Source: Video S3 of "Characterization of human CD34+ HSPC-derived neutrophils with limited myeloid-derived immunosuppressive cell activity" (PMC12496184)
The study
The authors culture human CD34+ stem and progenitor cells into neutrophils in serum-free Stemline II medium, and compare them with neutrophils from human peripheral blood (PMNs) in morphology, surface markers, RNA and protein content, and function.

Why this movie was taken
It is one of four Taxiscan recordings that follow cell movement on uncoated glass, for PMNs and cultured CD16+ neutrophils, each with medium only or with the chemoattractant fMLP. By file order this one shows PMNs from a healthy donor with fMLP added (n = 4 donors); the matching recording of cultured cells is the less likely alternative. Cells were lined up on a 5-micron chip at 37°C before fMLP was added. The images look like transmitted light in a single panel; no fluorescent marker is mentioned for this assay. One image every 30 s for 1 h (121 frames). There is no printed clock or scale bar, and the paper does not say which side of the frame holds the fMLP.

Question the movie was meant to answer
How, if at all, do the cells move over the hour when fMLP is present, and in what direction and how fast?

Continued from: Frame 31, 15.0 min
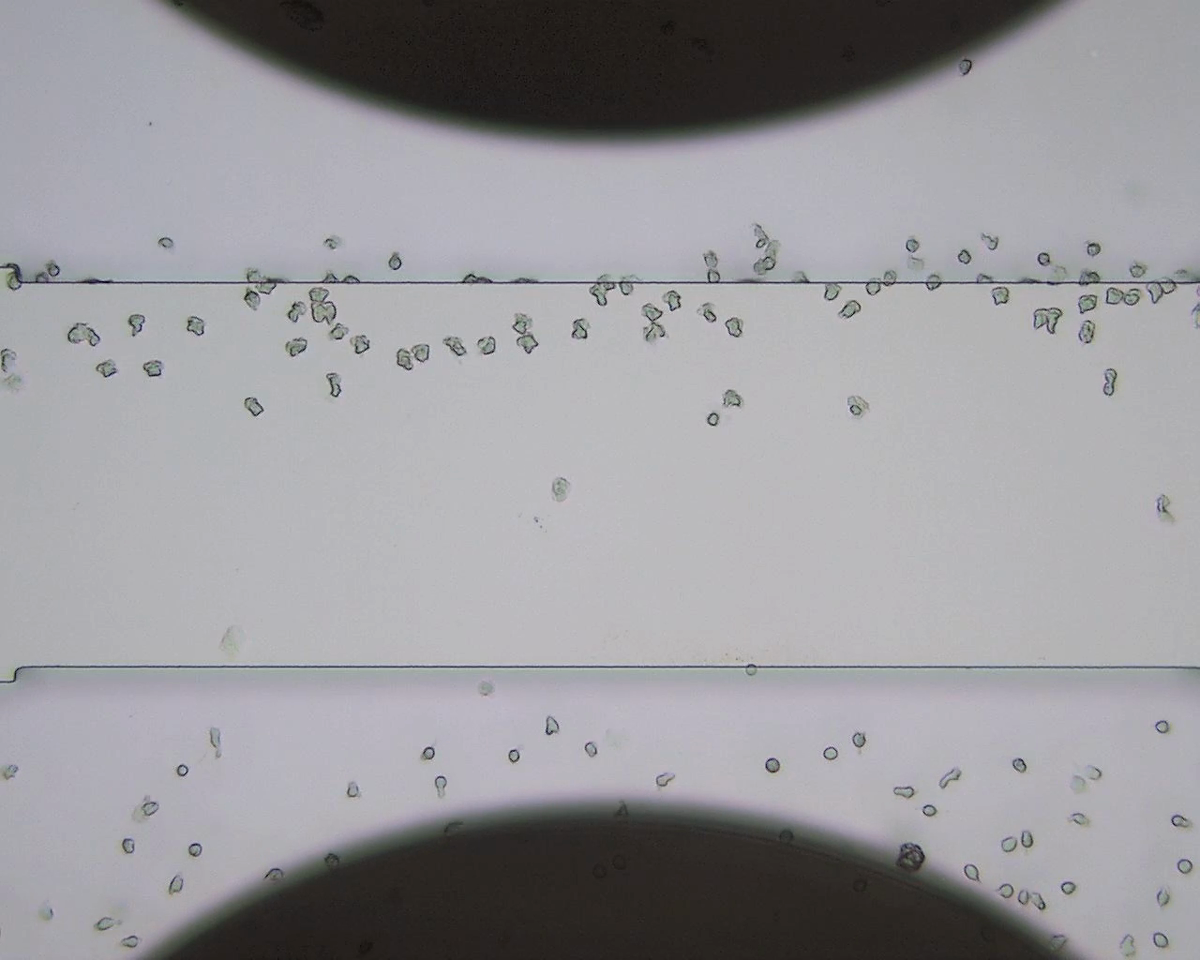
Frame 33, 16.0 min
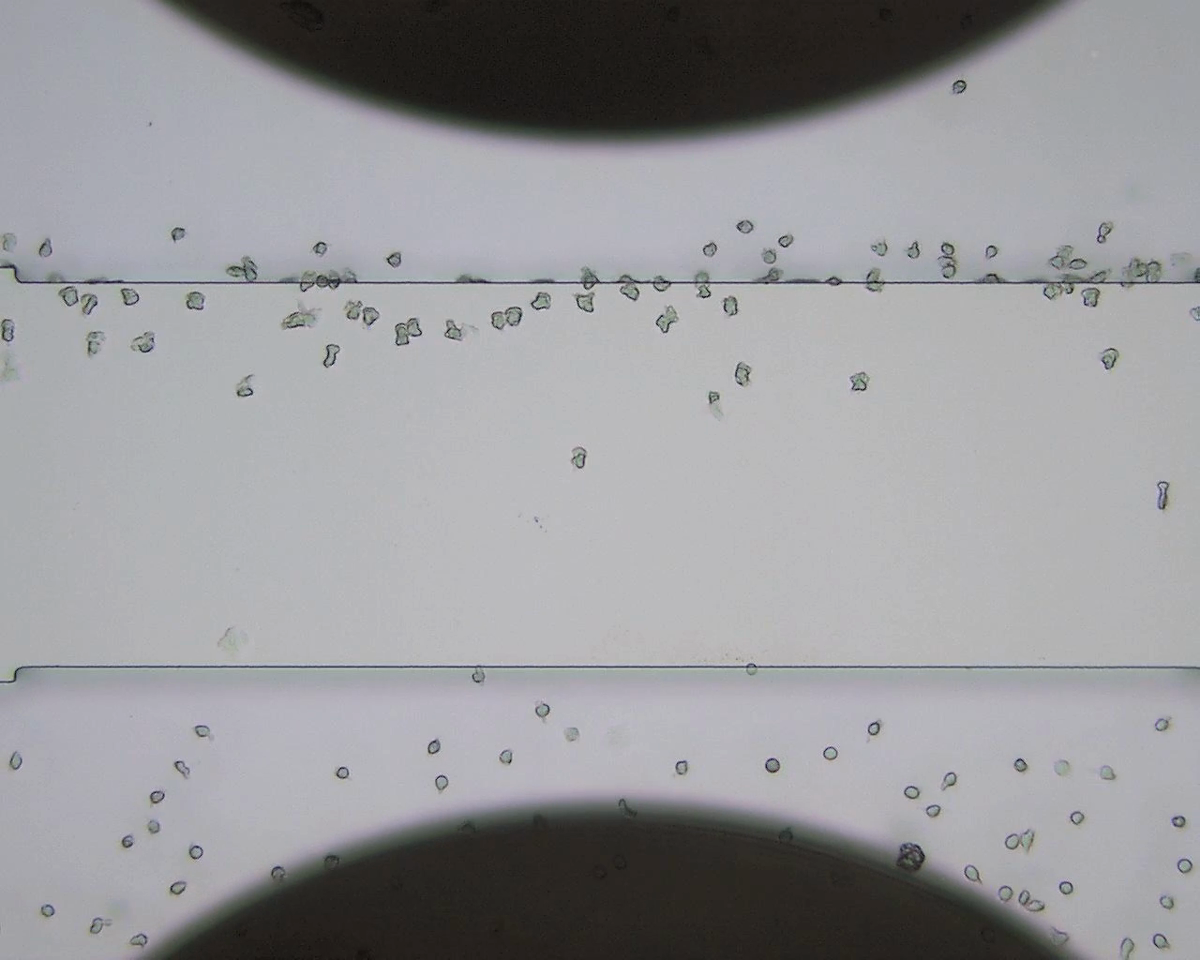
The neutrophils keep converting from directed crossing to crowding at the far edge. Many main-band cells still advance at about 16-17 µm/min on the assumed 260 µm length, while the late entrant makes over 20 µm/min and pulls in from a pale, spread shape to a compact one as it travels. A tight pair reaches the edge and rounds up there. Beyond it, cells shift in differing directions, again fitting loss of a clear guiding cue.

Loss of polarity can be very brief: one round cell spreads pale at 15.5 min and has a compact front with a pale rear by 16 min. In contrast, the spread cell just inside the starting edge stays put, and another straggler narrows into a rod but gains only about 8 µm.

In the loading compartment, the creeping cell compacts and touches the edge, with at least two more moving the same way behind it. Round neighbours stay still, so bulk flow is unlikely; the gradient may reach further back than I suggested earlier, or these cells may have become responsive late.

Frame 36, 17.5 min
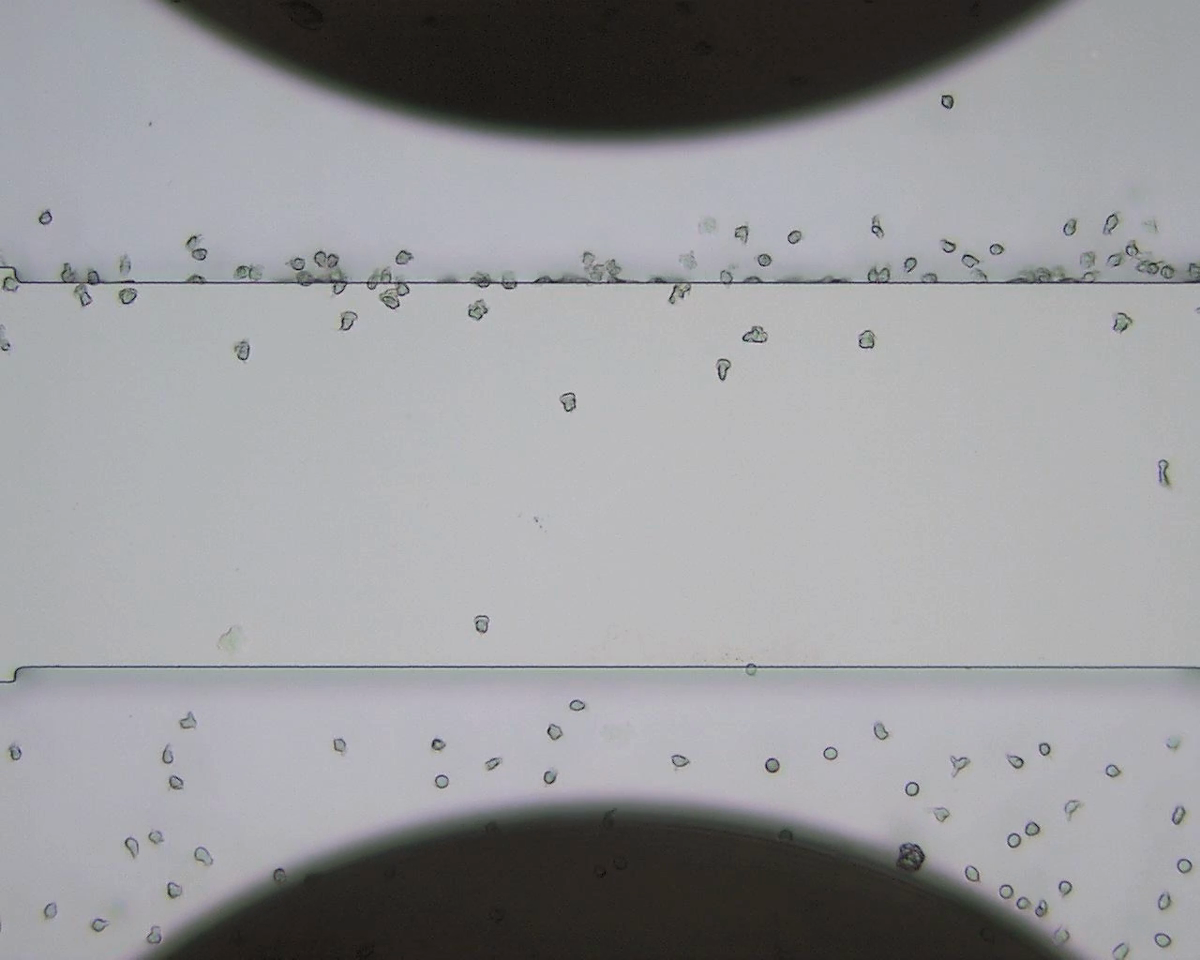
The neutrophil band has almost finished crossing, leaving a few stragglers and a newly recruited cell on the terrace. That new cell, which touched the starting edge at 16 min, squeezes inside by 16.5 min and moves about 20 µm/min, on the assumed 260 µm length. The earlier late entrant, now well past midway, keeps about 25 µm/min. A usable gradient therefore still spans the terrace, and late starters respond fully.

Stragglers differ more: several free, compact cells make 16-19 µm/min, while the rod makes only about 10. The cell with a pale tail pulls it in, narrows and compacts, but gains only about 13 µm/min, again suggesting that rear release limits speed.

At the far edge, arrivals accumulate as rounded cells and thin caps and spread little further out, fitting a weak or flat gradient there. A lone cell far beyond them drifts slightly toward the terrace, but it came from under the dark border of that compartment at 15 min, ahead of every cell that had crossed, so it says little about guidance after crossing.

In the loading compartment, a few cells creep toward the terrace at roughly 12 µm/min among motionless round neighbours. The round cell at the edge and the spread one just inside remain unresponsive, so readiness varies from cell to cell.

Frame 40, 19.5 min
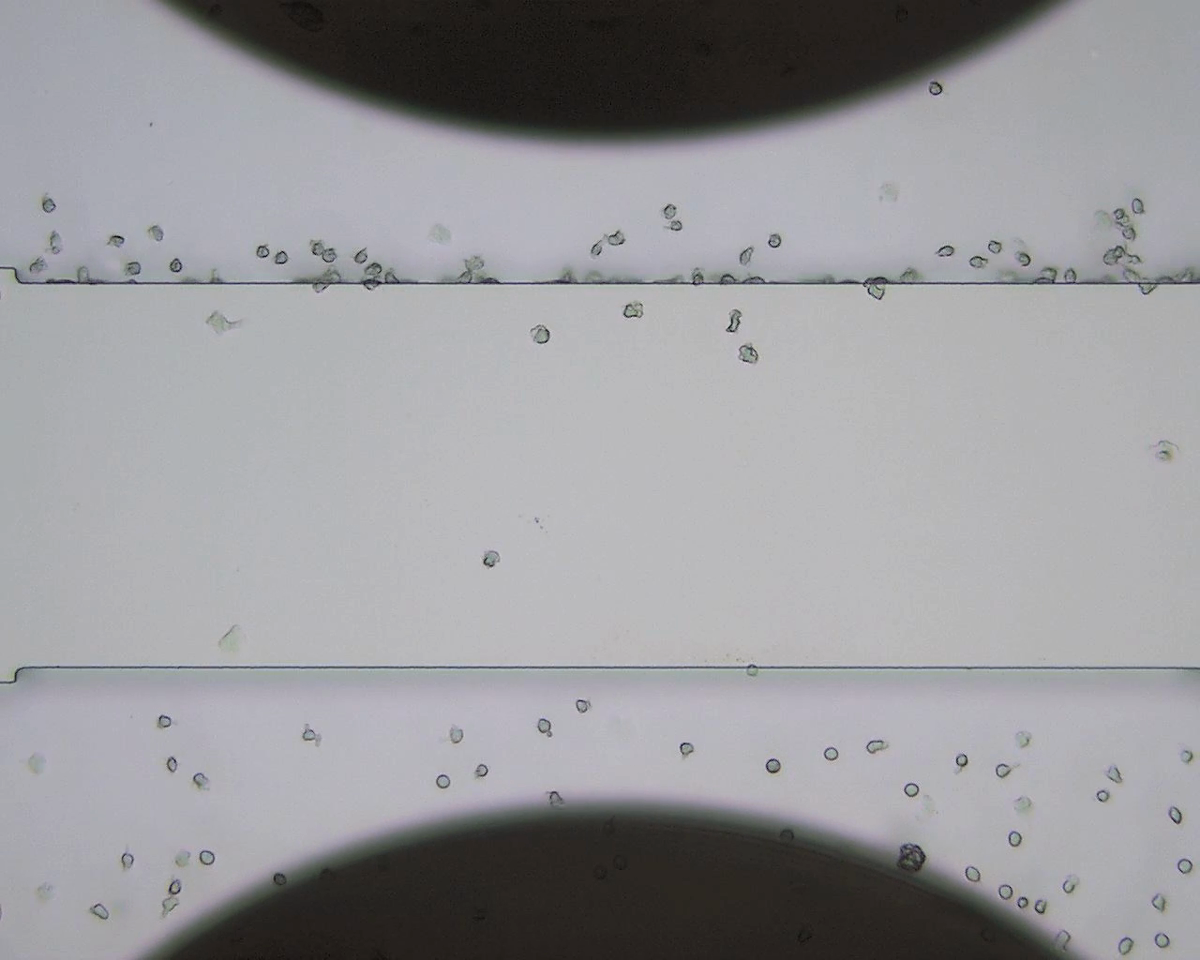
The neutrophils now begin to move both ways around the far edge. On the terrace, one compact cell sidesteps, then crawls back about 15-20 µm, while a neighbour a few cell widths away still advances at about 16 µm/min. Another cell appears to re-enter from the far compartment at 18.5 min, spreads pale, and moves about 20 µm inside. Probably the gradient is flattening there, or FPR1 has desensitised, leaving cells motile but poorly directed; secreted signals are also possible.

Further back, guidance still holds: the newest recruit makes about 22 µm/min and the earlier late entrant about 23, on the assumed 260 µm length. Two stragglers slow to roughly 7-10 µm/min as they turn pale and spread, one with a drawn-out tail, again linking lost polarity to lost speed.

No new cell enters. Former creepers in the loading compartment stall or wander in mixed directions, which weakens my suggestion that the gradient reaches far back there.

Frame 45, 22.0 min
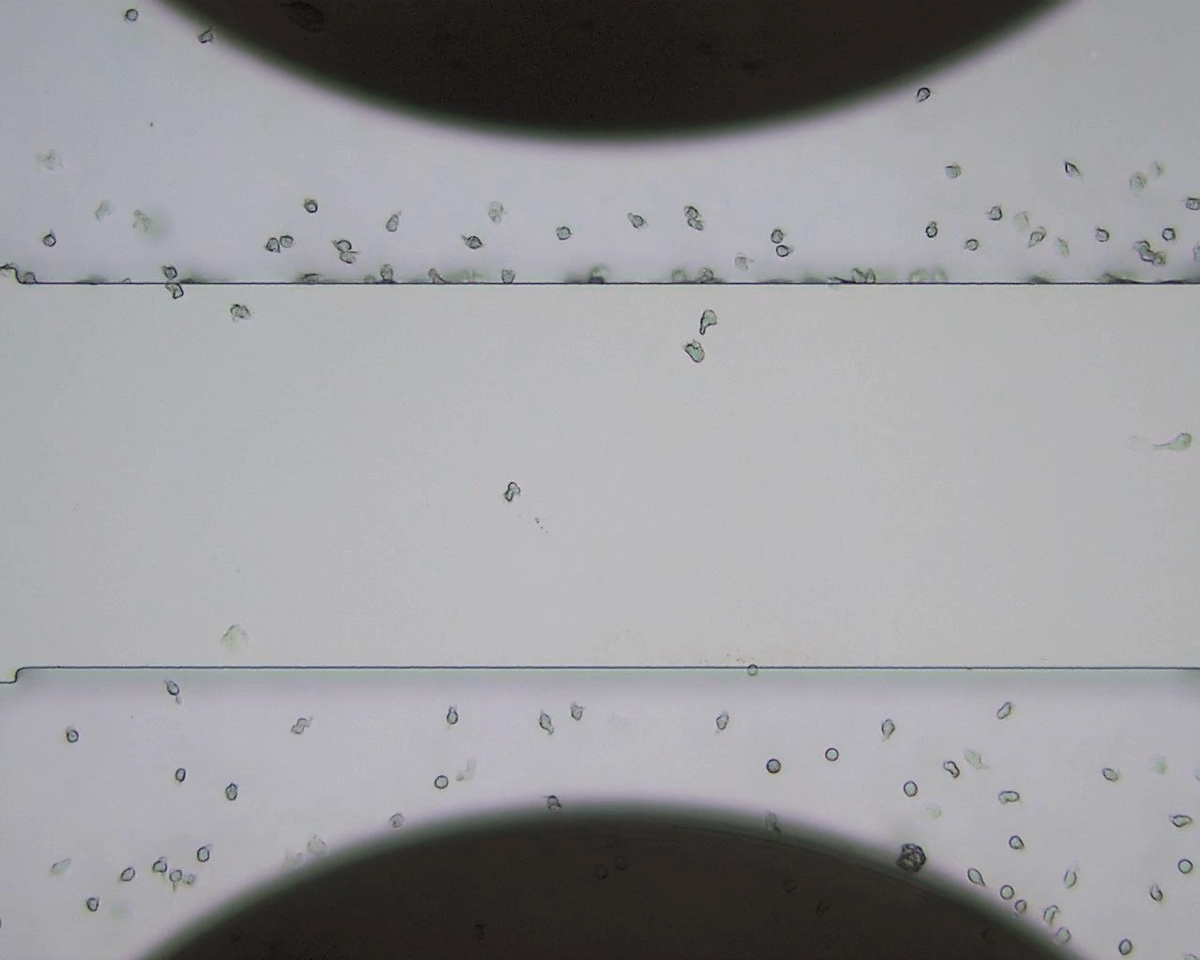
The neutrophils around the far edge keep crawling speed but lose a shared direction. One compact cell just inside runs parallel to the edge at about 20 µm/min on the assumed 260 µm length. Its neighbour drifts sideways and back, then turns forward after 21 min, and by 22 min the two lie almost touching. Another cell re-enters at about 20 min and follows the edge at a similar pace. Their motors therefore still work; guidance is probably weak here through a flatter gradient or FPR1 desensitisation. The pair's convergence could reflect chance or secreted signals.

Guidance is not entirely lost: the earlier late entrant and a slim straggler exit by about 21 min. A pale, tailed cell compacts and slants to the edge, again coupling compaction to progress. Mid-terrace, the newest recruit still advances, at about 18 µm/min.

Beyond the edge, some cells now range roughly 75 µm out, so the crowd is dispersing rather than remaining at the step. No new cell enters, and the spread cell near the starting edge stays put.

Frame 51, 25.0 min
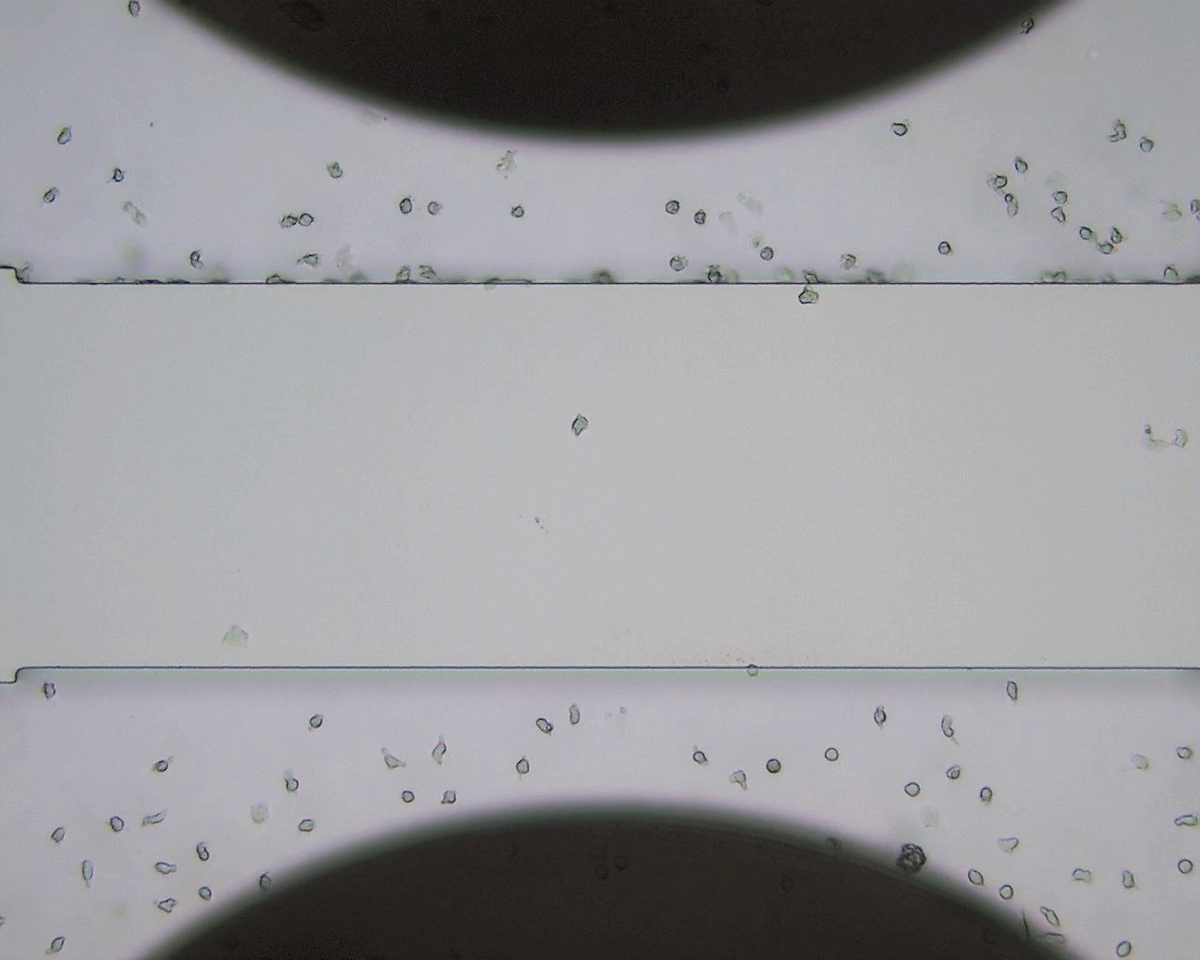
The neutrophils have nearly cleared the terrace, and guidance now differs among the few that remain. The newest recruit still makes about 22 µm/min, on the assumed 260 µm length, but on a steady diagonal, so its forward gain falls to about 15 µm/min. Its motor is intact; the cue may be flattening here too, though one cell cannot separate this from individual bias.

Near the far edge, the converged pair separates, arguing against lasting adhesion. One turns forward and exits by about 24 min, while the other runs along the edge at about 22 µm/min and meets it only at 25 min. The slanting, tailed cell also exits.

Another pale straggler mid-terrace barely advances, and its tail thickens into a compact knob, probably a rear that is still not released.

Beyond the edge, cells disperse in mixed directions, some drifting back. Cells in the loading compartment also roam without entering, so motility persists without shared guidance. The spread cell and the round edge cell stay inactive.

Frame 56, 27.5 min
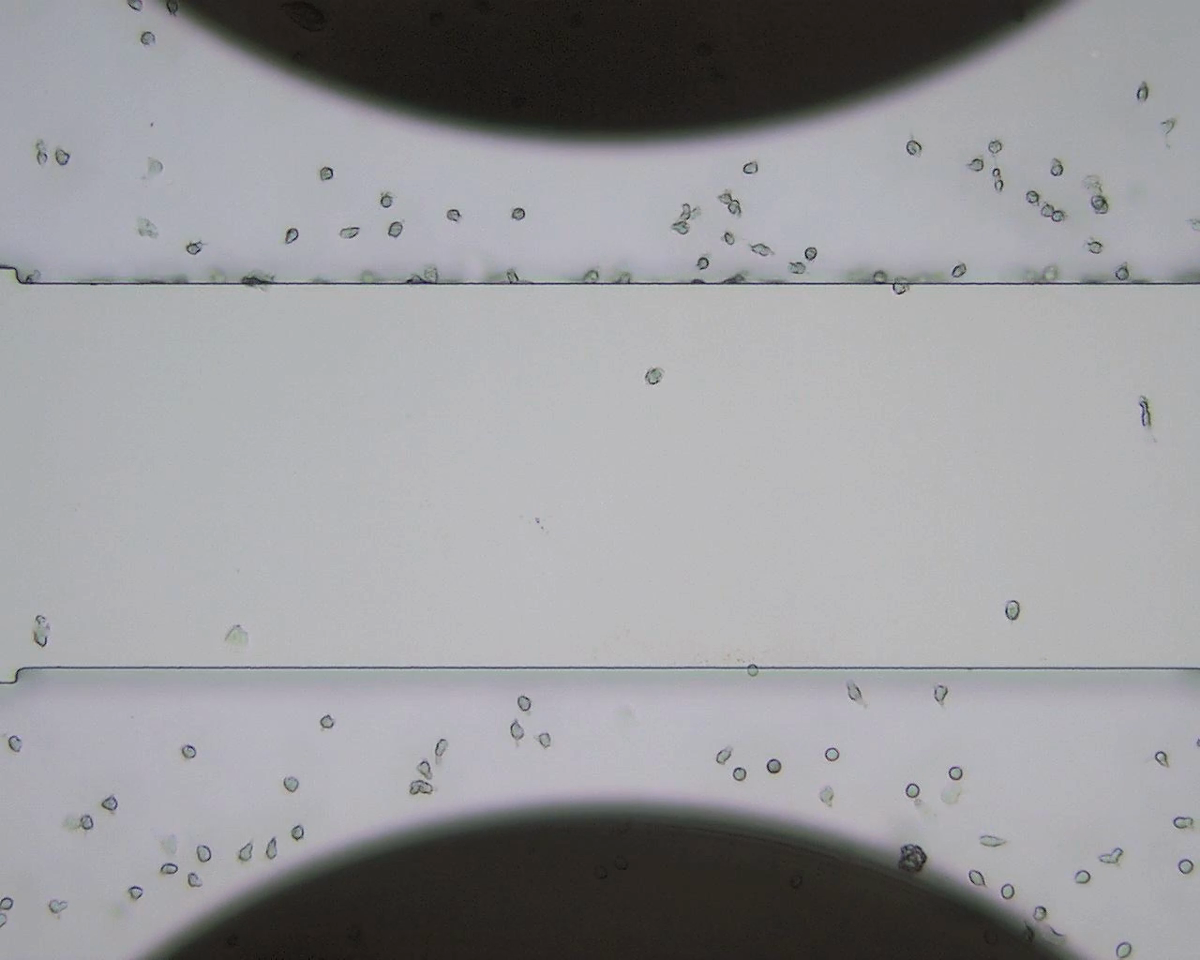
The neutrophils resume recruitment, showing that a usable cue still reaches the start of the terrace after almost half an hour. Two cells beside the starting edge straddle it at 26 min and enter. One climbs straight at about 25 µm/min on the assumed 260 µm length, the other at roughly 16 while lengthening. Two more approach the edge behind them, while the spread cell and the round edge cell stay put.

The earlier recruit, now about three-quarters across, keeps 24 µm/min on its diagonal, with only about 13 µm/min forward. Near the far edge, one cell skims just inside it at about 25 µm/min before straddling it at 27.5 min, and another dips in and leaves again. Guidance therefore seems stronger near the start than near the exit, probably reflecting local gradient shape, receptor desensitisation, or both.

I read the pale straggler's knob as an unreleased rear; instead it becomes the new body as the spread side shrinks to a tail, then narrows and points forward. That looks like repolarisation.

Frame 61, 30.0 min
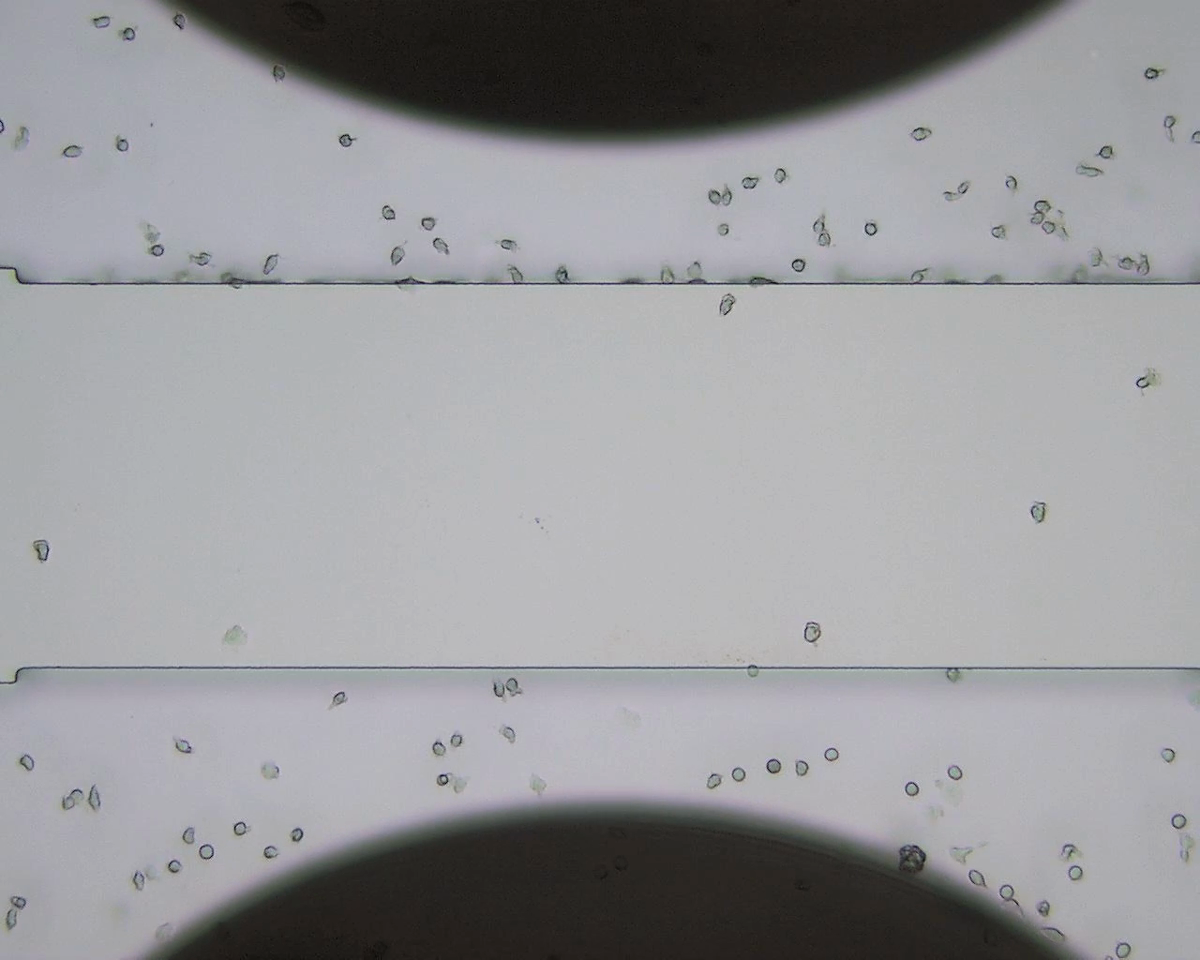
The neutrophils keep recruiting in a trickle, and the cue still directs those that enter. Of the two cells that came up to the starting edge, one squeezes inside between 29 and 29.5 min, while the other reaches the edge by 28.5 min and stalls there, so arrival does not guarantee entry. At least three more creep closer in the loading compartment among motionless round cells.

On the assumed 260 µm length, the two recent recruits climb at about 26 and 21 µm/min. The slower one has speeded up as it compacted. The diagonal recruit, close to exit, now makes about 28 µm/min, of which 19 is forward, so guidance does not simply fade toward the far edge, as I had proposed.

The pale straggler's repolarisation is only partial. It compacts at about 29 min but then shows a pale lobe again and gains just 8 µm/min; probably its front and rear remain unstable. The spread cell and the round edge cell stay inactive, and no exited cell re-enters.

